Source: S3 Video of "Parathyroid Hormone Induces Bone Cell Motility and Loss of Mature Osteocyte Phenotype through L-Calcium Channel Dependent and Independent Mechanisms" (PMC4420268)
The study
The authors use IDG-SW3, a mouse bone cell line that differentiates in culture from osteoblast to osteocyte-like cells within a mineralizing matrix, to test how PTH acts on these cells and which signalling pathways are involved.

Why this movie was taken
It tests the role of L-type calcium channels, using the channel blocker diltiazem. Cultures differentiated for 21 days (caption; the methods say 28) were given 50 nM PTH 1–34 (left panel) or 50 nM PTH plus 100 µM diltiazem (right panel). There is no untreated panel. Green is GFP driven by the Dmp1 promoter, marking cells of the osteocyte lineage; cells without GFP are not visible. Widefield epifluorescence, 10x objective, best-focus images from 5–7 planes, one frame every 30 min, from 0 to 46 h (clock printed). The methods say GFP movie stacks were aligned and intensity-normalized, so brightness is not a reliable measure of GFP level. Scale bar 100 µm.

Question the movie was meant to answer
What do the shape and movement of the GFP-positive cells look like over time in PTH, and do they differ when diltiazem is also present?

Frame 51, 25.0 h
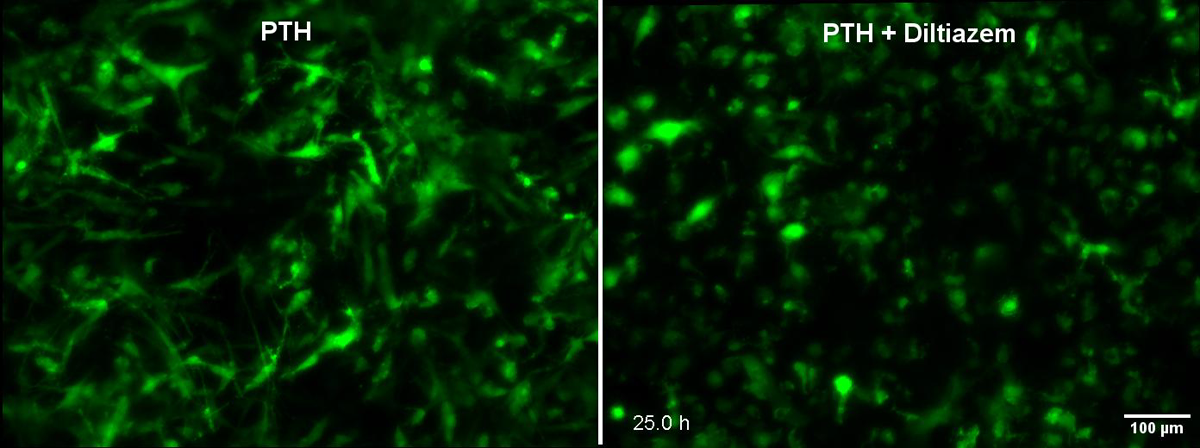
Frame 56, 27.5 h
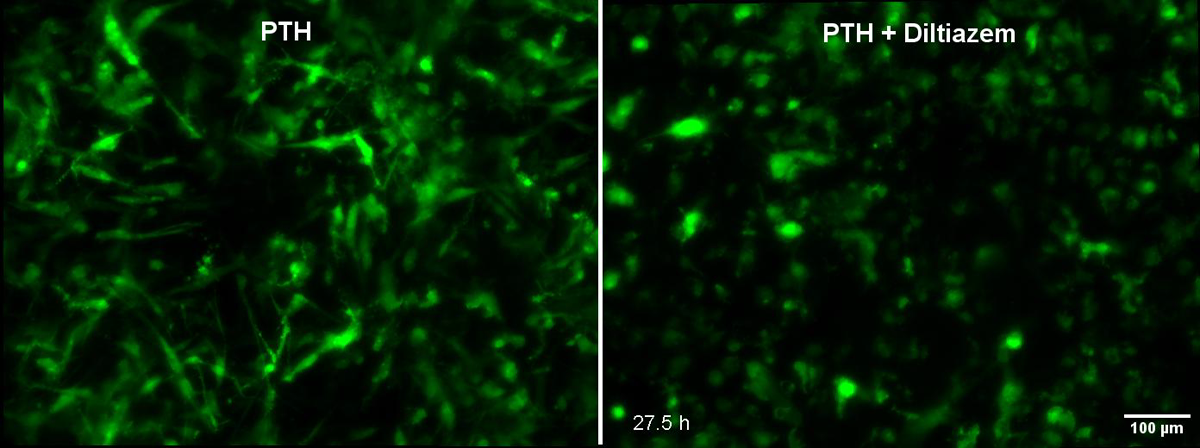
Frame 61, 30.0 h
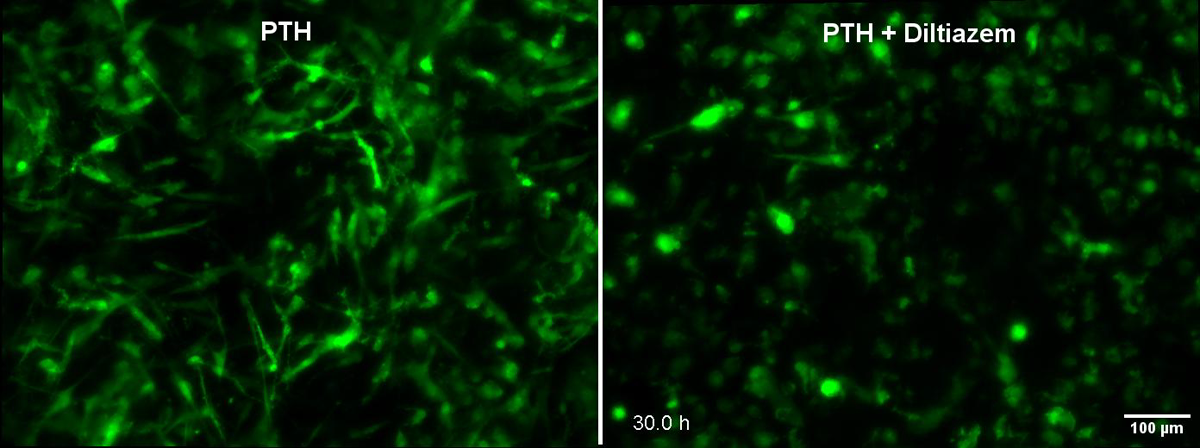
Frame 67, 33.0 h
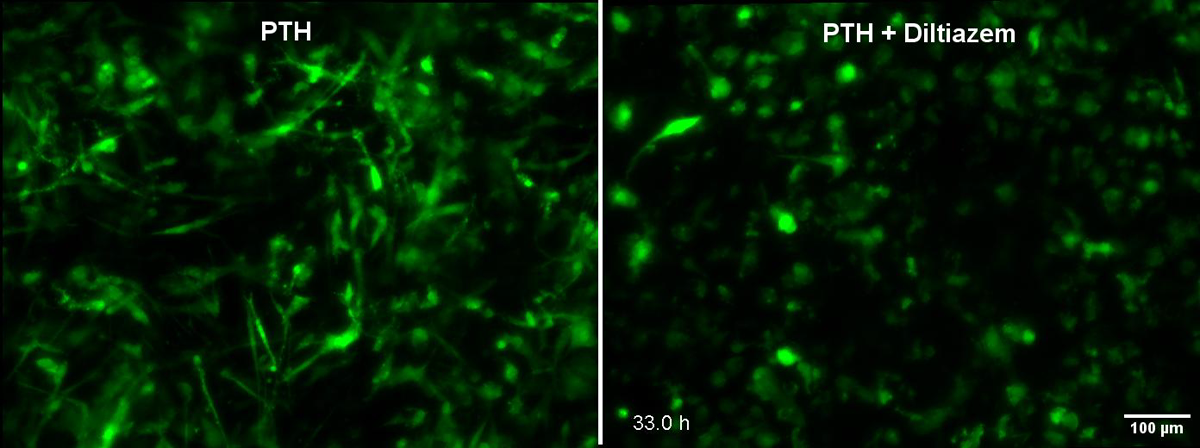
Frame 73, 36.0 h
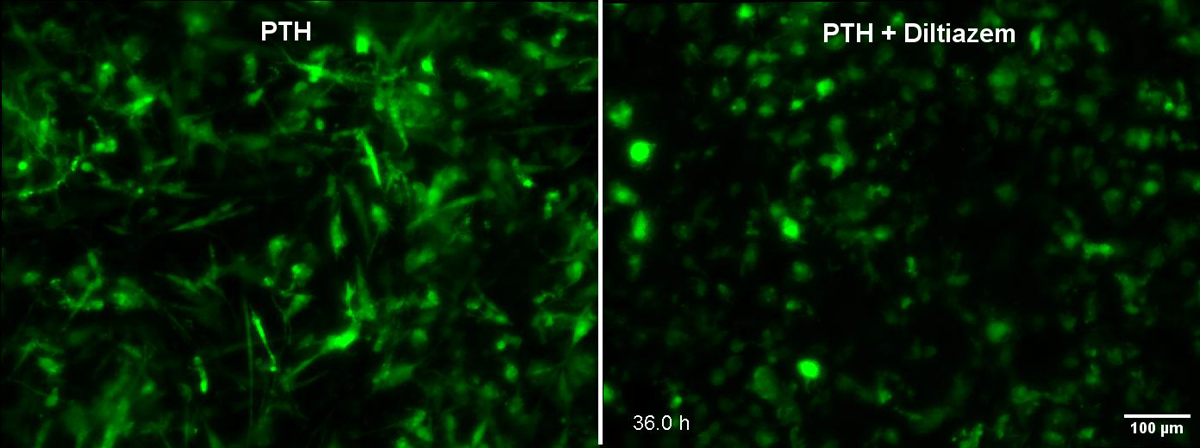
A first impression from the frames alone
A rounded cell survives more than 25 h, makes an out-and-back trip and stops near where it started. Seen: after rounding, this cell stays nearly in place to about 28.5 h, glides away to about 32-33 h, turns round, and by about 38-39 h is back close to its starting site, where it stays to 46 h. It remains compact throughout. The notes record the outward glide and the two return legs, but not that together they form a return. Established: adherent cells usually need spread adhesions for long mesenchymal movement, while confined or weakly adhesive cells can move in a rounded, amoeboid way. Inference: an unresolved elastic tether, a matrix channel or a self-made track may guide it. Its long survival also shows that rounding under diltiazem is not simply the first step of dying.

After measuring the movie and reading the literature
One rounded bone cell loops out and back
In a drug-treated bone-cell culture one rounded cell stayed intact for 25 hours and made a 100-micrometre loop out and back by a shifted route, but three of six similar round cells checked there disappeared or broke up, so it is a single survivor rather than proof that rounding is harmless.

Bone cells that round up under a drug are easily taken for dying. The first reader picked one that rounded, lived on, travelled and came back. The trip is real, but it is one cell, and its neighbours speak against the wider lesson.

The tests that would settle cause, a viability dye, labelled matrix and a membrane marker, cannot be run on this movie. What can be counted is fate. Of six bright round cells I checked in the diltiazem panel, three disappeared or broke up, two of them from full brightness within one frame and one after shedding specks; one split in two and is unclear; two, including the target, were intact at the end. Loss of signal may mean lysis, detachment or leaving focus. So survival for 25 h holds for this cell, not for rounding under diltiazem in general.

The target can be followed in every frame as one object. After about 8 h nearly at rest it runs 104 um in 4 h, turns, and comes back 85 um in 6 h. Static neighbours do not share the movement. Three details weaken the tether and channel ideas: the return lies 14-18 um to one side; it is slower than the outward leg and steady, unlike recoil; and the cell comes no closer than 17.6 um to its launch point, then creeps 41 um on. By the reader's own test, a clearly separate return path refutes retracing. A search for a hidden fibre was inconclusive.

Comparisons help. Another diltiazem cell, elongated, pulls back along a long visible process at 40-50 um/h, rounds up and vanishes soon after, so that return may be collapse before loss. In PTH alone an elongated cell shuttles repeatedly along one line. Returning is confined neither to diltiazem nor to round cells. Neither of the two other movies shows a comparable round trip by a compact cell.

Against pure chance, a free persistent walk built from this cell's own steps returns in only about 1-2% of runs. That hints at spatial bias, but the walk has no obstacles and the cell was chosen after the fact. Footprint-driven reversal is established in other cells (PMC8257581), and is the nearest known result.

The source paper plots only mean velocity, lowered by diltiazem (Fig 6D); Figs 3 and 7 add no paths. What remains is a modest, unreported example of one round bone cell that stays intact and moves. Tracking every round cell to its end, with a viability dye, is the next step.

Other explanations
1) Loose spatial constraint or self-made footprint: about 27%. For: rarer than 2% in the free-walk null; footprint reversal is known (PMC8257581). Against: side-shifted path, one trip; matrix invisible.
2) Elastic tether or retraction fibre: about 5%. Against: return steady at about 15 um/h for 6 h, slower than outward, displaced sideways. Ridge test for a hidden GFP fibre was inconclusive: gaps at frames 66-74 (minimum 0.7 or less), but only 2.3 and 10.9 in a cell with an obvious process, and a high line value at frames 62 and 76 where neighbours lie on it. A fleck near the start (frames 61-70) is gone by 71. Contrast: the upper-left diltiazem cell pulls back along a visible process at 40-50 um/h, rounds up, then vanishes between frames 73 and 74, so that process-guided return may be collapse before loss, not migration.
3) Narrow channel used both ways: about 3%; legs are 14-18 um apart.
4) Loose or detached cell carried by slow convection, or registration or joined tracks: about 5%. Unbroken track and static neighbours argue against the last two; a weakly attached cell drifting is not excluded.
Slow dying: separate from the path question. This cell has steady area and moves long after rounding, but 3 of 6 round cells in the panel were lost and it may die after the movie ends. Loss could be lysis, detachment or leaving focus; 73-74 is also a step of larger than usual frame change (right panel 4.2 against median 2.4), whereas 79-80 is not (2.4).

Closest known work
Nearest, PMC8257581 (opened): MDCK, Caco2 and RPE1 cells on micropatterns leave footprints and reverse at the edge of visited territory. Same: run, reversal, return. Differs: patterned substrate, many cells, repeated oscillation. Left as new: only one round Dmp1-positive cell in a thick, PTH plus diltiazem culture making one side-shifted loop.
PMC6759523 (opened): live imaging of Dmp1-lineage cells in mineralizing cultures, 4.8 um/h early and 0.7 um/h later, some constrained in collagen. No PTH or diltiazem; no out-and-back track in the passages read.
PMC4420268 (opened): same movie, mean velocity only.
PMC8423822, PMC4651903 (not opened, listing): amoeboid or rounded melanoma migration. PMC9376069 (not opened): diltiazem lowers breast cancer cell migration.

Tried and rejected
'Rounding is not the first step of dying' as a general rule: not supported, 3 of 6 round cells lost, 1 unclear, 2 intact. Exact retracing: rejected. Elastic recoil: disfavoured. Ridge test for a hidden fibre: inconclusive. Registration: rejected as cause. Joined tracks: rejected, unbroken in every frame. Reversal specific to diltiazem: not supported, a PTH-only cell shuttles along one line. Free-walk null: came out against pure chance (0.8-1.7%) but is obstacle-free and post hoc. Auto-tracking catches only bright compact cells; it recovered the target (104 um, frames 59-67-78), but other tracks swap or end early.

